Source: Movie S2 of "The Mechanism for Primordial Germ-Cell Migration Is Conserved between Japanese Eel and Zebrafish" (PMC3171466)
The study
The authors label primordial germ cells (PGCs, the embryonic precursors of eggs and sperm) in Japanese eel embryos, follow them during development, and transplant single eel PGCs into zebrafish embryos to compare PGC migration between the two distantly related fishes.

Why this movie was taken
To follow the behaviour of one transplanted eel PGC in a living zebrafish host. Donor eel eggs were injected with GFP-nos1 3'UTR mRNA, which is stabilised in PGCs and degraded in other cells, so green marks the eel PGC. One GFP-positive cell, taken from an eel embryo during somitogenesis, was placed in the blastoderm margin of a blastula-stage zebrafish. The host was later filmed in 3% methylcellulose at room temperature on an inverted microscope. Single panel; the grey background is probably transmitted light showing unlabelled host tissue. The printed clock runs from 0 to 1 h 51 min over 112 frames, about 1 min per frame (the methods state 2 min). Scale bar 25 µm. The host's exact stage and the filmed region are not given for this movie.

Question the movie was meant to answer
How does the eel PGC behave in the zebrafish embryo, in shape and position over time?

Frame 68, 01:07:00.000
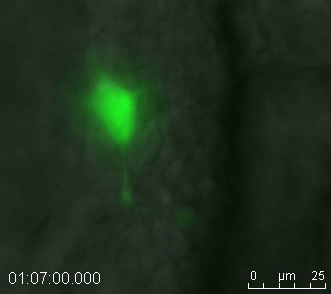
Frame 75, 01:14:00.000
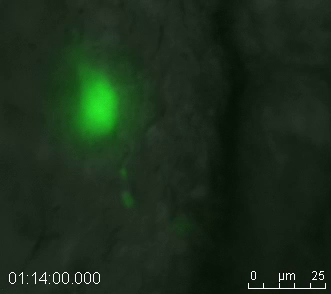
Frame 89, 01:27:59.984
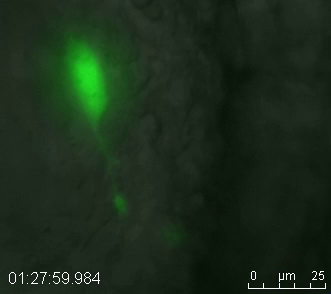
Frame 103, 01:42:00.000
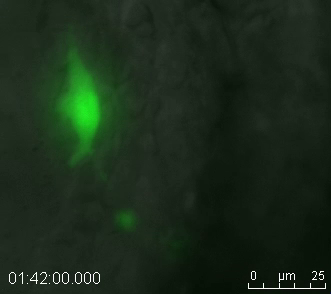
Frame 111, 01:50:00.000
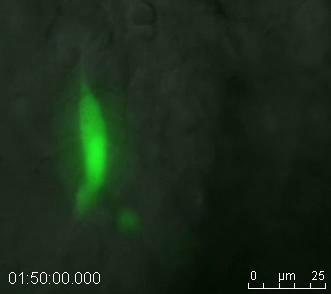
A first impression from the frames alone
The PGC leaves a lasting GFP-filled piece of itself in host tissue, and the piece grows rounder and larger. Frames: the broad rear drains to a neck, then a thread, leaving a foot about 3 µm across by 1:07. The foot stays in the tissue for over 40 min while the body leaves and returns. It is elongated at 1:19-1:25, compact at 1:31 and about 7 µm across by 1:51. The patch present at 0:00, joined by a beaded strand, looks like an earlier example. Known: migrating cells can leave retraction fibres and migrasome-like vesicles, and C. elegans PGCs lose lobes to endoderm. Inference: the eel PGC may shed cytoplasm repeatedly, through adhesion that holds better than the thread or because host cells grip or engulf it. A foreign host could exaggerate this. The late growth could be inflow, swelling, relaxation or only defocus.

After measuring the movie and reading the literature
Germ cell's anchored foot brightens after cell returns
In the one filmed eel germ cell, a small glowing foot stays behind on a thread, dims, and doubles in brightness once when the cell touches it again; the movie cannot show whether the foot was refilled or replaced, or whether it was ever cut off.

What cannot be decided comes first. One cell was filmed, in one focal plane, without a membrane label, so neither cutting-off nor flow of cytoplasm along the thread was tested.

As the transplanted eel germ cell retreats, its broad rear narrows to a neck, then a thread, leaving a green foot in host tissue (frames 60-68). That part of the observation is real: the origin from the cell is seen directly. The foot stays in the neighbourhood for the rest of the movie, though its motion matches nearby tissue only roughly.

Its history differs from the first reading. It first shrinks and dims: integrated signal falls from about 9200 at frame 65 to 4500 at frame 76. At frame 77 the returning body sends a bright lobe to the foot; in frames 78-79 the old foot is lost in a bright oblique process slightly to one side. Mean signal then doubles, 5532 to 11542. Contact and step are seen. Whether the old foot was refilled or replaced is not separable. The event happened once: the cell's second approach (108-112) gave no step, and the older patch never brightened in this way.

Later the foot becomes rounder. From frame 87 to 107 its diameter rises from 4.2 to 5.2 µm with about 40% more signal at a flat peak, which may be filling, refocusing or display effects. In the last five frames the outline spreads to about 6 µm while peak drops and the integral stays equal, as defocus or spreading predicts. Focus indicators disagree: tissue texture falls, the body edge sharpens.

Was it shed? By eye a thread is present in most frames of 82-95, though its measured contrast is weak. It vanishes at 96, partly returns at 97, and is not detectable after about 102. An invisible thread is therefore not proof of a cut. Severing is shown in none of the two patches. The older patch, joined by a beaded strand at 13-22, lasts to about frame 109 without growth.

Neither other movie repeats it: S3 has a separate dot for three frames, S1 a faint streak.

The source paper's Fig 3A arrows mark this foot and the earlier strand as a filopodium-like process; the passages read say nothing of retention or brightening. Swollen ends of retraction fibres are known in zebrafish embryos, and worm germ cells lose lobes. What remains new is one foot in one cell, brightening once after contact: a modest new case of a known kind.

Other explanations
1. True shedding (cytoplast or migrasome-like body). For: no visible thread after about frame 102; older patch persists away from the cell. Against: contact at 77, thread by eye through about 95, thread lost at 96 and partly back at 97, single focal plane. Detached by frame 112: about 0.35; severing shown in 0 of 2 patches; permanence cannot be told.
2. Real swelling or inflow after 1:26. For: integral up about 40% from 87 to 107 with flat peak. Against: display-scaled, compressed signal; imperfect halo subtraction; possible refocusing; no rise after 107. About 0.35.
3. Late growth mainly optical. For: 108-112 equal integral, lower peak, larger area; falling tissue texture. Against: 87-107 integral rises at flat peak; body edge sharpens. About 0.4 overall, 0.75 for 108-112 alone.
4. Replacement of the old foot by a new protrusion at 77-79. For: oblique process, about 8-14 px shift. Against: same neighbourhood, lobe ran to the old foot. About 0.45, against refill of the same foot about 0.5.
5. Host engulfment. Untestable. About 0.1.
6. Unrelated host fluorescence or debris. Against: origin from the cell is seen. Below 0.03.

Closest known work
Nearest opened: PMC10698254 (review, passages read): migrasomes form at ends and crossings of retraction fibres, expand, are reported at 0.5-3 µm, and occur in zebrafish gastrulae. Same: swelling at the end of a fibre. Differs: smaller and marker-defined. Left as new: one anchored foot in one eel PGC that doubles in signal after one re-contact.
PMC3171466 (opened): same cell and structure, read as a filopodium-like process.
PMC9536838 (opened, passages): C. elegans PGC lobes cannibalised by endoderm. Same: germ cell loses cytoplasm to neighbours. Differs: engulfment shown there, untested here.
PMC8260996 (opened, passages): zebrafish PGCs, low-adhesion bleb motility, contractile rear.
PMC10110502 (opened, word search gave no match; only abstract known).
PMC3914811 (opened, passages): sturgeon PGC in goldfish; no foot or fragment there.
Not opened, abstracts only: PMC6391022 (cytoplasm flows into PGC blebs), PMC4397908 (PGC filopodia in guidance).

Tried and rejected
First automatic foot track slipped onto a bead on the thread around frames 68-77 and its Gaussian volumes traded off against background; replaced by a seeded track with a half-plane profile facing away from the body, which was hand-seeded through 77-79. A check's profile failed (empty first bin); only its drift, body and texture values are usable. Whole-field drift replaced by local patches because tissue shears. Steady growth from 1:07 to 1:51 rejected. Repeated shedding as a shown behaviour rejected: 0 of 2 patches shown severed. Not excluded: refocusing or display scaling behind the 87-107 rise.

